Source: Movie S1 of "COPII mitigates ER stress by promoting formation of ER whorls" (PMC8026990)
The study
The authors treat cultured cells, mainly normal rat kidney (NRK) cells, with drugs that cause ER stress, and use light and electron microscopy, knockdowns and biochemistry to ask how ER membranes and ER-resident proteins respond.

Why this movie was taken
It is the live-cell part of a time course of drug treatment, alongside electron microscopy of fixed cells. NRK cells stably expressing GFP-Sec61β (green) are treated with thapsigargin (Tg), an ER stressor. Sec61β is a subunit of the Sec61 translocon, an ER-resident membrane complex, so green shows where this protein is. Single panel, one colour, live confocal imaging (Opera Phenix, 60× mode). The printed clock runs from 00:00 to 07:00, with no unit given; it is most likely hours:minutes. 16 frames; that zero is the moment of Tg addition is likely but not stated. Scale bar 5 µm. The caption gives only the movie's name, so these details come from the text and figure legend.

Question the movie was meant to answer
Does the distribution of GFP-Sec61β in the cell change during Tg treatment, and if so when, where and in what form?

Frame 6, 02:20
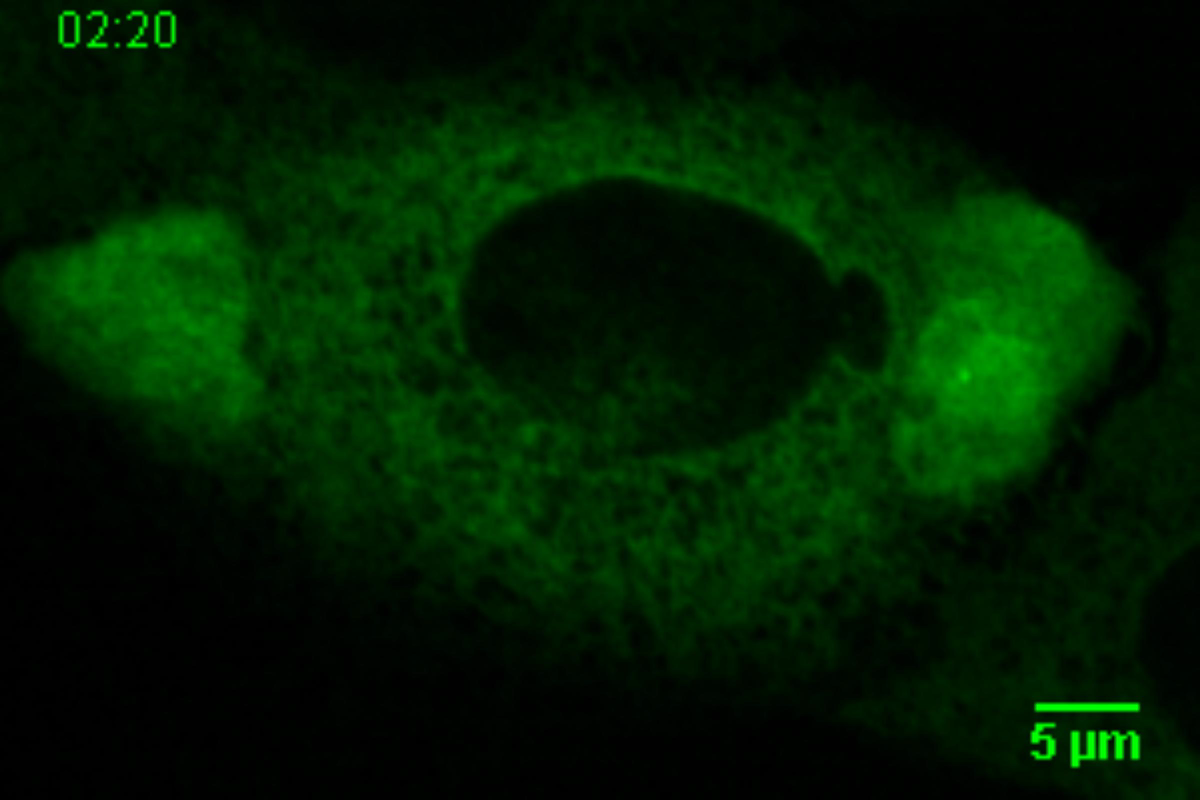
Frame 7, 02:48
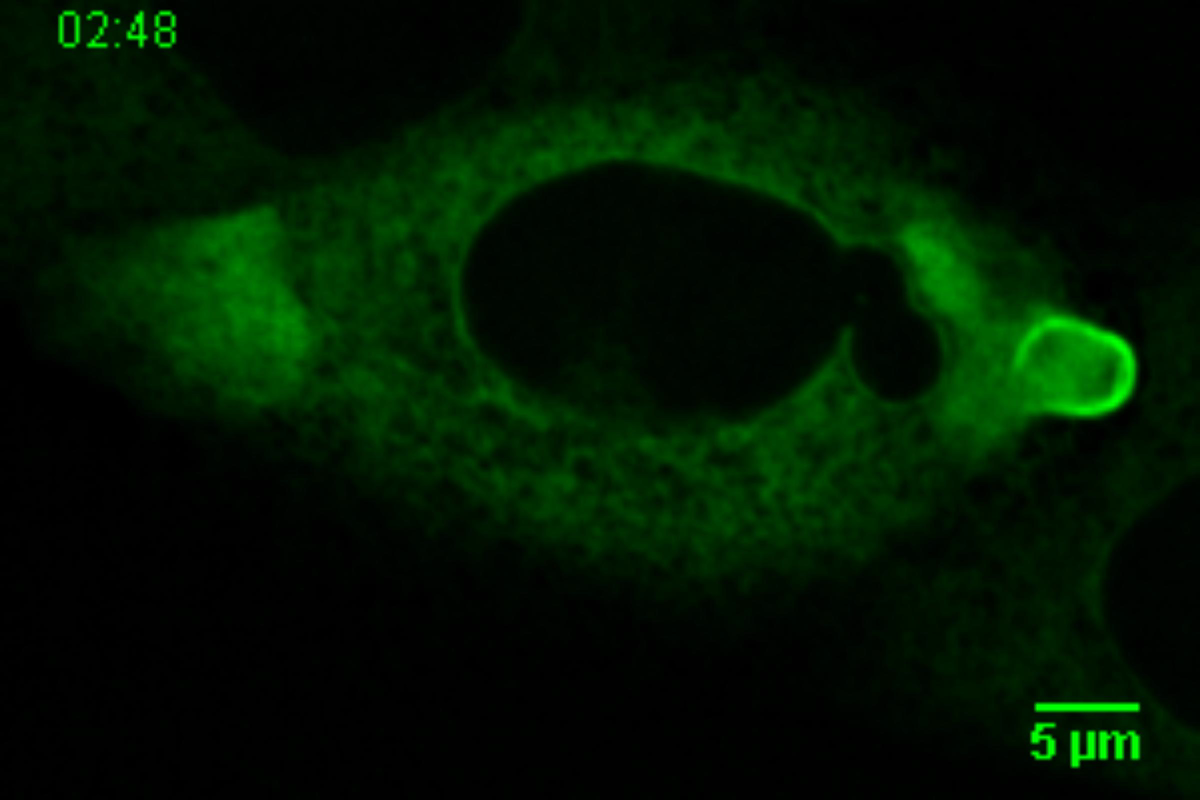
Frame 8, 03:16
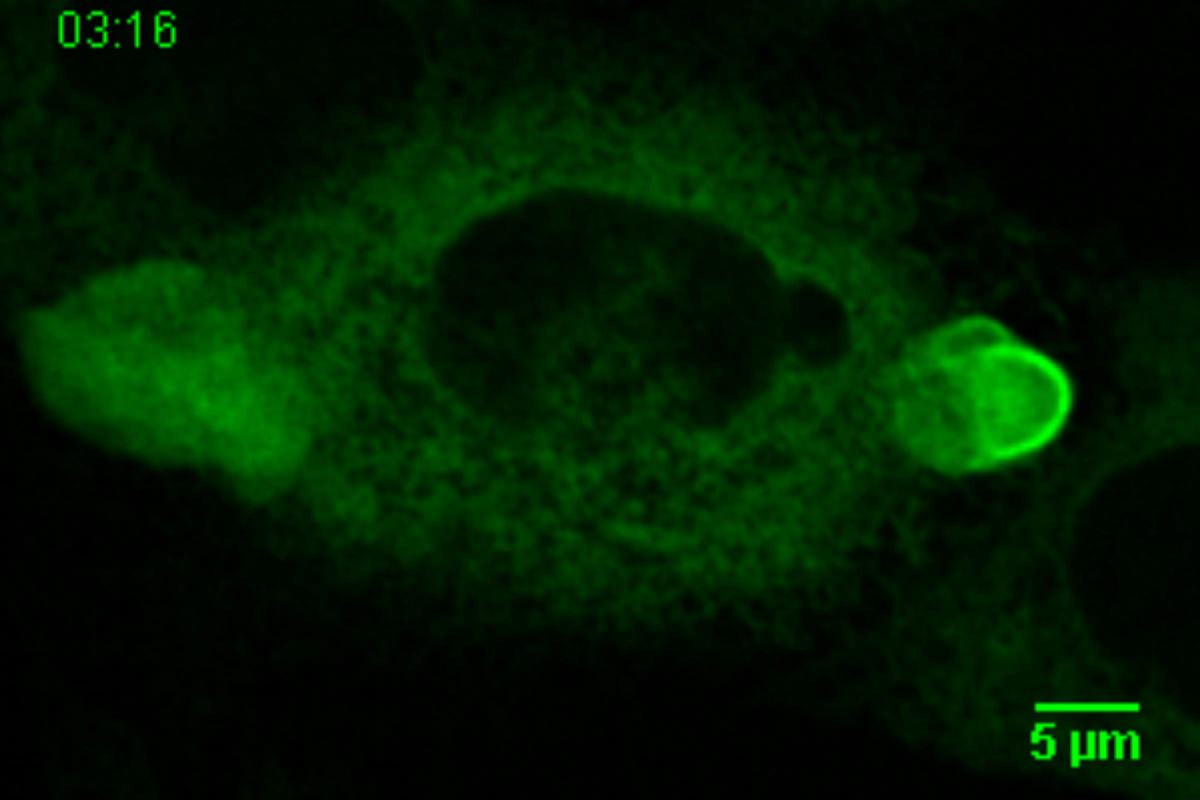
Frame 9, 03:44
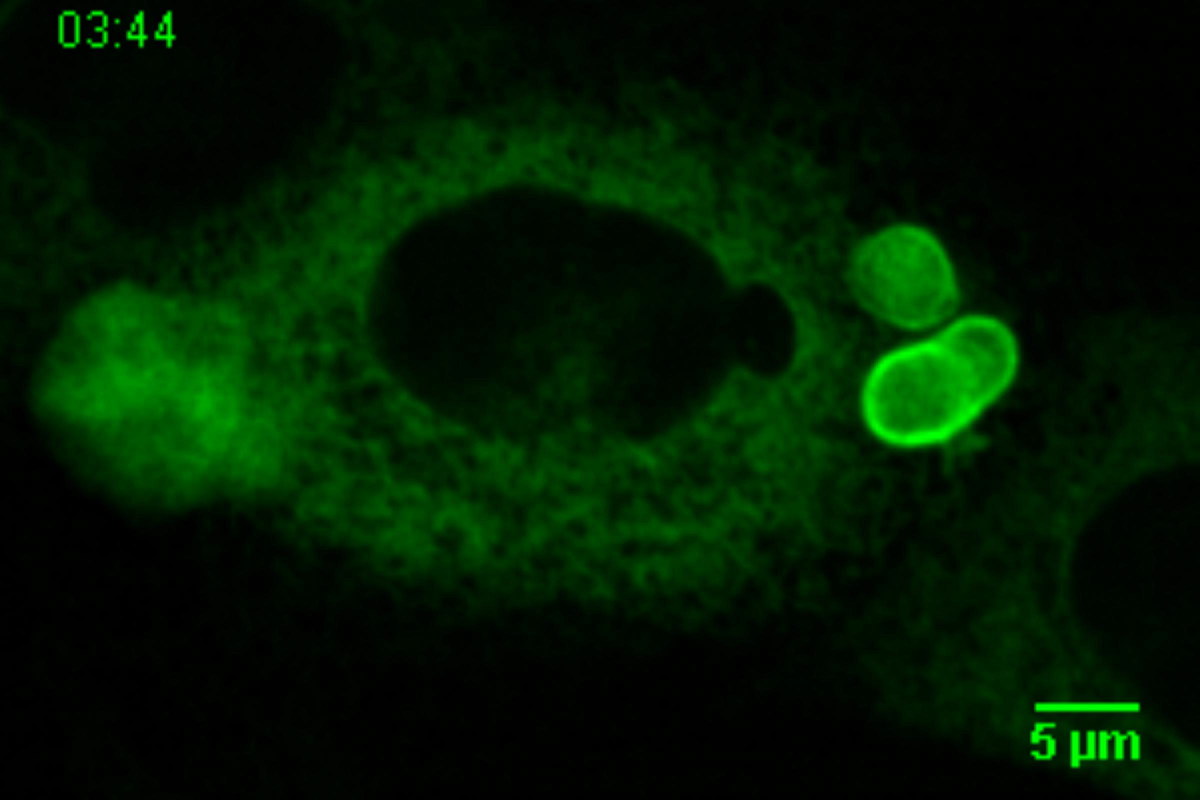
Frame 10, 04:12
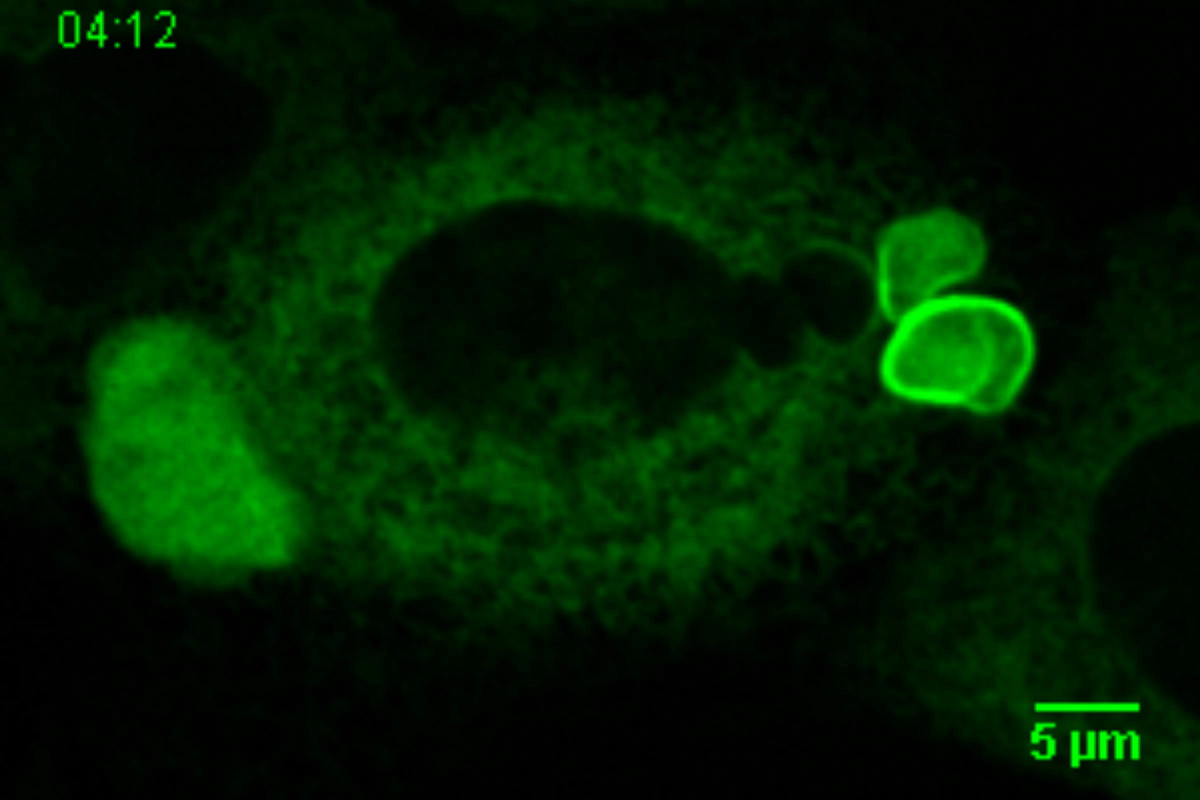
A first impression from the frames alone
A rimless, sharply bounded dense ER state precedes the rimmed bodies. Seen: at 02:20 the masses have abrupt borders with the ordinary mesh, nearly straight on the nucleus-facing side of the far mass, with few mesh gaps and no bright rim. The far mass remains near-uniform and bounded through 04:40 while changing from wedge to lens to bean to rounded mass. Inference: ER may first separate into a packed phase with its own interface, for example tethered tubules, clustered vesicles or crystalloid-like membrane, and only then be layered. Its internal structure may differ from that of a whorl. A thick, ER-filled cell end is the main alternative.

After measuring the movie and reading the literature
Packed endoplasmic reticulum comes before ringed whorls
In one drug-stressed cell, internal membrane first gathers at both cell ends into dense, even masses without a bright edge, and ringed membrane bodies later appear in their place, as the source paper itself reports.

First, what the movie cannot show: with one colour, one plane and one cell, exchange across the border (FRAP), a volume marker and the structure of this particular mass are untestable, and the border measurement came out mostly against a sharp interface.

What is seen is sound. From 01:52-02:20 Sec61b gathers into dense, even masses at 2 of 2 poles of one cell. The far mass rises from 1.9 to 2.35 times the mesh between 02:20 and 04:40 while the mesh stays steady. It is rimless in 6 of 6 frames: 0-2% of outline positions have a bright edge, against 35-78% once it is a rimmed body. Dark gaps nearly vanish (under 1% of pixels against 14-15% in mesh), though that pole was finer-grained or blurrier beforehand.

The 'sharp border' must be narrowed. The nucleus-facing stretch at 02:20 is sharp in 9 of 13 scans (median 0.44 um) and nearly straight. Around the mesh-facing outline, however, the median is 1.0-1.6 um in every frame, against 0.4-0.6 um for the later rimmed body.

At 05:08 a small ring appears in a cavity at the edge of the far mass, and by 06:04 a compact rimmed body stands there with under half the area. Signal in the plane is not conserved from frame to frame, so that one becomes the other is inferred. The first rim at the right pole came five frames earlier (2:20 on the clock).

The ordinary half of the interpretation, a packed ER state that precedes layering and differs in structure, is the paper's own conclusion. Fig. 3d boxes this very mass, and the Discussion describes 'a densely packed mesh' of vesicular-tubular structures from which whorls always emerge. The correlative electron microscopy that the first reader proposed was done at 2 h in another cell: narrow tubules and vesicles inside, ordinary wider ER outside. Sar1a is concentrated there, and two further time-lapse cells repeat the order. This argues against a crystalloid, and against a thick cell end as sole cause.

The other half, a membrane phase with its own interface or tethers, is untested. The mostly broad border weakens it, and the sampled micrograph looks loosely spaced.

Left as new beyond the source: rim and border measurements and a pole-to-pole lag, in one cell. The masses are real, reported and largely explained; interest is low.

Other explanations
1. Thick or rounding cell end filled with ordinary ER: about 0.05 as sole cause. For: masses sit at cell ends that retract; borders mostly 1.0-1.6 um wide, as a slope in thickness could give; no volume marker. Against: optical section; sharp internal stretch at frame 6; brightness doubles while mesh is steady; CLEM shows changed membranes in another cell. It may contribute to brightness.
2. Crystalloid or ordered OSER-like lattice: about 0.03. For: uniform. Against: no lattice in CLEM at 2 h. Later masses not examined.
3. Membrane phase with its own interface (demixing): about 0.08 as an added description of the favoured reading, not exclusive. For: sharp near-straight stretch at frame 6. Against: border broad elsewhere and in all five later frames; angular, changing shape; no FRAP.
4. Already layered body whose rim is out of plane: about 0.04. For: rims show only in some cuts; the rim test itself drops to 24-30% in right bodies at frame 14; EM has stacks at 3 h. Against: 6 of 6 frames rimless in the far mass; no rim by GI-SIM at 2.5 h.
5. Display scaling, clipping, repeated frames: below 0.01.

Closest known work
Nearest, PMC8026990 (opened; source): same cell, same masses, same order, plus CLEM identity. Left as new: only border-width, rim and lag measurements in one cell.
PMC8865080 (opened in passages): time-lapse of Tg-treated cells, ER aggregation and whorls condensing over hours; passages read describe no separate rimless state.
PMC8430881 (opened in passages): plant HMGR-induced OSER grows by peripheral ER addition and inward compaction; overexpression, not drug stress.
PMC12352019 (not opened; abstract opening): STEM tomography of crystalloid ER and whorls in HEK cells.
PMC13081923 (not opened; abstract opening): ER lipid demixing into solid multilamellar rods; a different setting.

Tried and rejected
Band rim/core ratio failed to separate rimmed bodies from masses and was replaced by profiles perpendicular to the outline, which do separate them except for right bodies at frame 14. Row scans were replaced as the general border test because they cross slanted borders obliquely and sampled only one stretch; the perpendicular test still gives broad borders, though a smoothed outline adds some width. Frames 1-4 control: 1, 1, 5, 1 sharp fits, all outside brighter, so no matching border. Some single-line fits failed (frame 8). Signal conservation: not supported, one plane and clipped. Six searches found no closer report than the source.

